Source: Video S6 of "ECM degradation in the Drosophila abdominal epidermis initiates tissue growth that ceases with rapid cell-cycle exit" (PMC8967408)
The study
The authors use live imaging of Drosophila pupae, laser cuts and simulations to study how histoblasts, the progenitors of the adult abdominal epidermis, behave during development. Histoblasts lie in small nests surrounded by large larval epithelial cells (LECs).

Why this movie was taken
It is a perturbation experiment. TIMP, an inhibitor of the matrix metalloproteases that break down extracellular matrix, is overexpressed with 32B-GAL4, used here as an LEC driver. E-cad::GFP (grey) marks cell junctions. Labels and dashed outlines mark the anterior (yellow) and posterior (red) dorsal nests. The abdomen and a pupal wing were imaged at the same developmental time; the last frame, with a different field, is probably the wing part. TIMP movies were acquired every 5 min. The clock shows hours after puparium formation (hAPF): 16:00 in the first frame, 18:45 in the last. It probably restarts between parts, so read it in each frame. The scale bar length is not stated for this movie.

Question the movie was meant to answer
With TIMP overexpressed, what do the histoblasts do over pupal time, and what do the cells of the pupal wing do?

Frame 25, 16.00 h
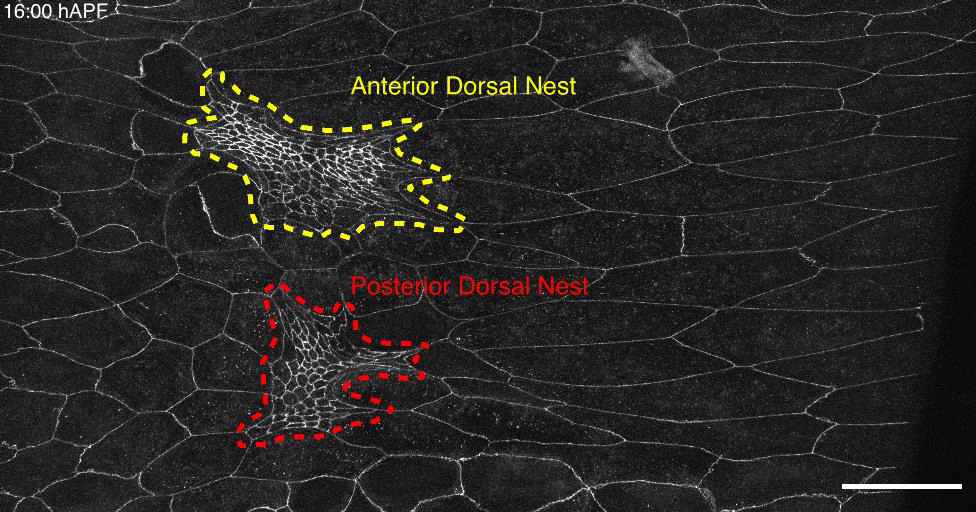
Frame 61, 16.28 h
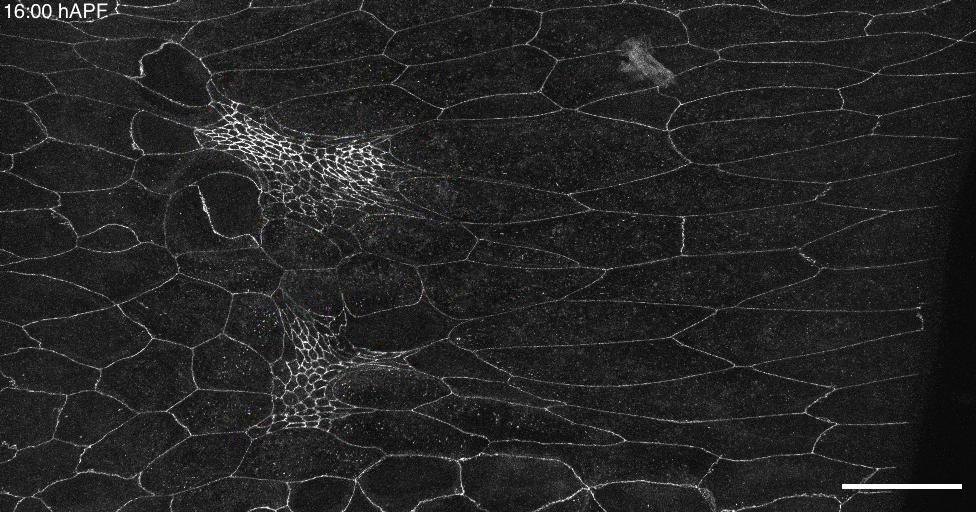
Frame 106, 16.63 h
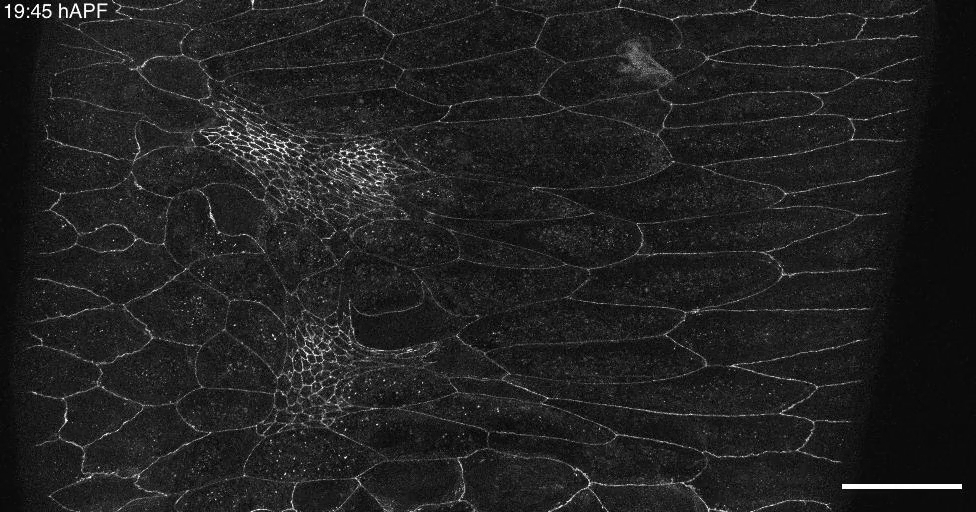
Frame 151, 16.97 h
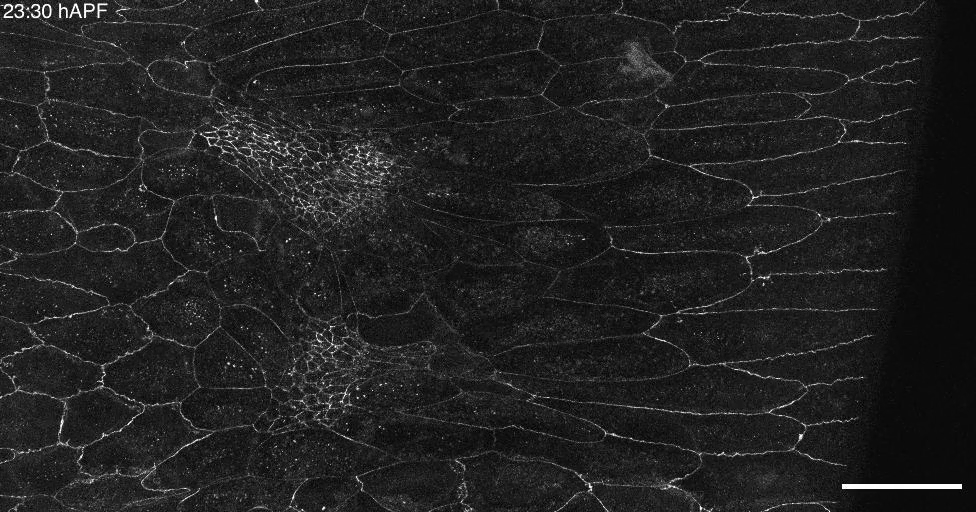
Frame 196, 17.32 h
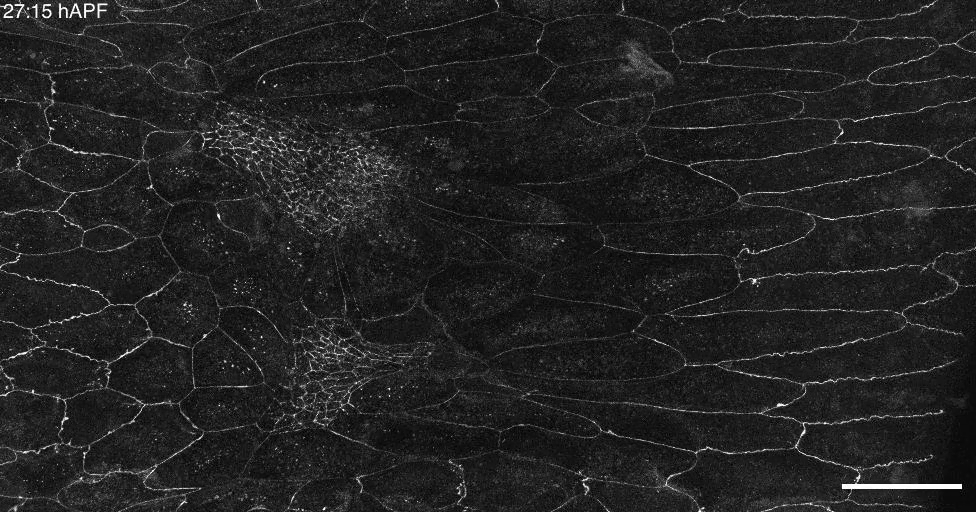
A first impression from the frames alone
The blocked nest may contract and relax instead of only failing to expand. Seen: at 16:00 the dorsal histoblasts are elongated toward the midline and taper into LEC junctions. By about 17:10 to 19:45 they form a small-celled, more isotropic, rounded cluster and the points fade. A second dense cluster remains toward the ventral tip, with a looser mesh between them. Inference: if the points are held out by tension, this is a slow release or an active pull by the nest. Retained matrix alone predicts no change in shape, so the LEC-nest force balance may change under TIMP without any spreading. Fading of the thin points out of focus could exaggerate it.

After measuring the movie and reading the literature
Half of a blocked cell nest shortens slightly
When breakdown of the underlying matrix is blocked, one fly abdominal progenitor nest does not spread; in the single pupa filmed, the half facing the back's midline shortens by roughly a fifth over about seven hours and its points recede while large larval cells ahead drift towards it, but whether it is squeezed or simply relaxes is untested.

The decisive tests, cutting the points over time, a z-stack and more TIMP pupae, cannot be run here. What follows is one anterior nest in one pupa.

Histoblasts normally spread as the matrix beneath them is broken down. Under TIMP, Collagen IV stays high and they stay put. The first reader saw the dorsal half round up and lose its points, and proposed release of tension or active pull.

A modest change is real, but later than described. The dorsal half keeps its length to frame 81, is 11% shorter at frame 107 and 18% at 151, with 5 of 5 rows shortened by then. Both tracked points recede. At 17:10, however, the points were still long, and the dense cluster was present from the first moving frame. The whole anterior nest keeps its area at 19:45, and the posterior nest lengthens by 23%, with 0 of 6 rows shortened. The blocked tissue as a whole does not contract.

The rear of the dorsal half drifts dorsally as its front turns back, and far larval cells drift ventrally at 48 of 50 points. In 10 of 10 rows this drift is larger far from the nests than near, the reverse of a nest pulling. It comes closest beside the most shortened part. I infer a mild local squeeze, at 0.4. Three results count against it: larval cells level with the lengthening posterior nest drift too; near larval cells in one row move the other way; and the match between drift and nest length fails after frame 121. Wild-type larval cells show a similar drift (43 of 50 points) beside an expanding nest.

The paper's laser cuts cut both ways. Cut TIMP discs shorten only about 7% along this axis at 16 h, strain has not fallen by 26 h, and isotropic tension is unchanged. Yet Figure S4L shows the bias towards dorso-ventral tension lost, even reversed, by 26 h, with overlapping whiskers. That supports the reader's view that force balance may change; it does not separate release from squeeze, and argues against an active pull. Tilt remains possible because only one projection exists; late fading fits the E-cadherin internalisation the authors note.

Figure 5A draws this nest losing its jagged outline without comment. The outlines of the Figure S5A TIMP example barely shorten, and its posterior nest shrinks rather than lengthens. Larval nests compacted by larval cells are known (PMC11175506). What is left as new is regional, uneven shortening in a single pupal nest, cause untested.

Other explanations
R1. Passive release of DV tension (the reader's first option), 0.25. For: Figure S4L plots fitted tension anisotropy (DV minus AP) in TIMP falling from about +0.16 at 16 h to about -0.1 at 26 h, which corrects my first report; the direction fits DV shortening. Whiskers overlap, and a squeeze would lower DV tension too. Against: cut-disc DV strain does not fall (about 0.07 to 0.1), isotropic tension is unchanged (Figure 4F, G, M), and cutting shortens discs only about 7%, less than the 18% here. Cuts were in the nest body, not at the points, at two time points, so tension at the points is untested.
R2. Active pull by the nest, 0.08. For: both ends converge. Against: LEC drift grows away from the nest (10 of 10 rows); DV tension bias falls; posterior nest lengthens. No myosin reading; not excluded.
R3. Tilt, curvature or focus, 0.2. For: single projection, moving field edge, dimming nest. Against: nest and LECs move in opposite directions, so not a rigid shift; far junctions stay sharp.
R4. E-cadherin loss merely hides the points, 0.07. For: authors note late internalisation; dots from ~frame 100. Against: the junction moves before fading. Explains late fading only.

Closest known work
PMC11175506 (opened, passages; nearest): larval histoblast nests shrink apically and buckle without division under pressure from growing LECs. Same: non-dividing nest compacted among LECs. Differs: larval, no TIMP, folding, and force tested. Left as new: regional pupal shortening with matrix retained, in one nest, cause untested.
PMC8967408 (source, opened): arrest, smoothing outlines, tension values. Differs: no regional strain or LEC flow over time under TIMP.
PMC3314956 (opened, passages): LECs migrate posteriorly, then dorsally from ~28 hAPF; the earlier ventral drift is not in passages read.
PMC8335404 (opened, passages): front and rear histoblasts migrate alike; no matrix block.
PMC4538364 (opened, passages): delayed spreading after altered cell cycle; no compaction in passages read.

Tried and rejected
Segmented cell area as a compaction measure: contradicted by tracking in the posterior nest. Nest outline by threshold: leaked into LECs. Ventral-domain strain: 9 points, ranges 0.6-1.6. Wild-type leading-edge numbers in a check: pinned to the crop border, unusable; wild-type nest strain was therefore not measured. First comoving script gave no output. Scale-bar reading failed, so distances stay in pixels. Wild-type LEC drift by column is uneven (-2.7 to -15.5 px), so no gradient is claimed there. My first report's statement that tension is unchanged was too broad: it holds for isotropic tension, not anisotropy.

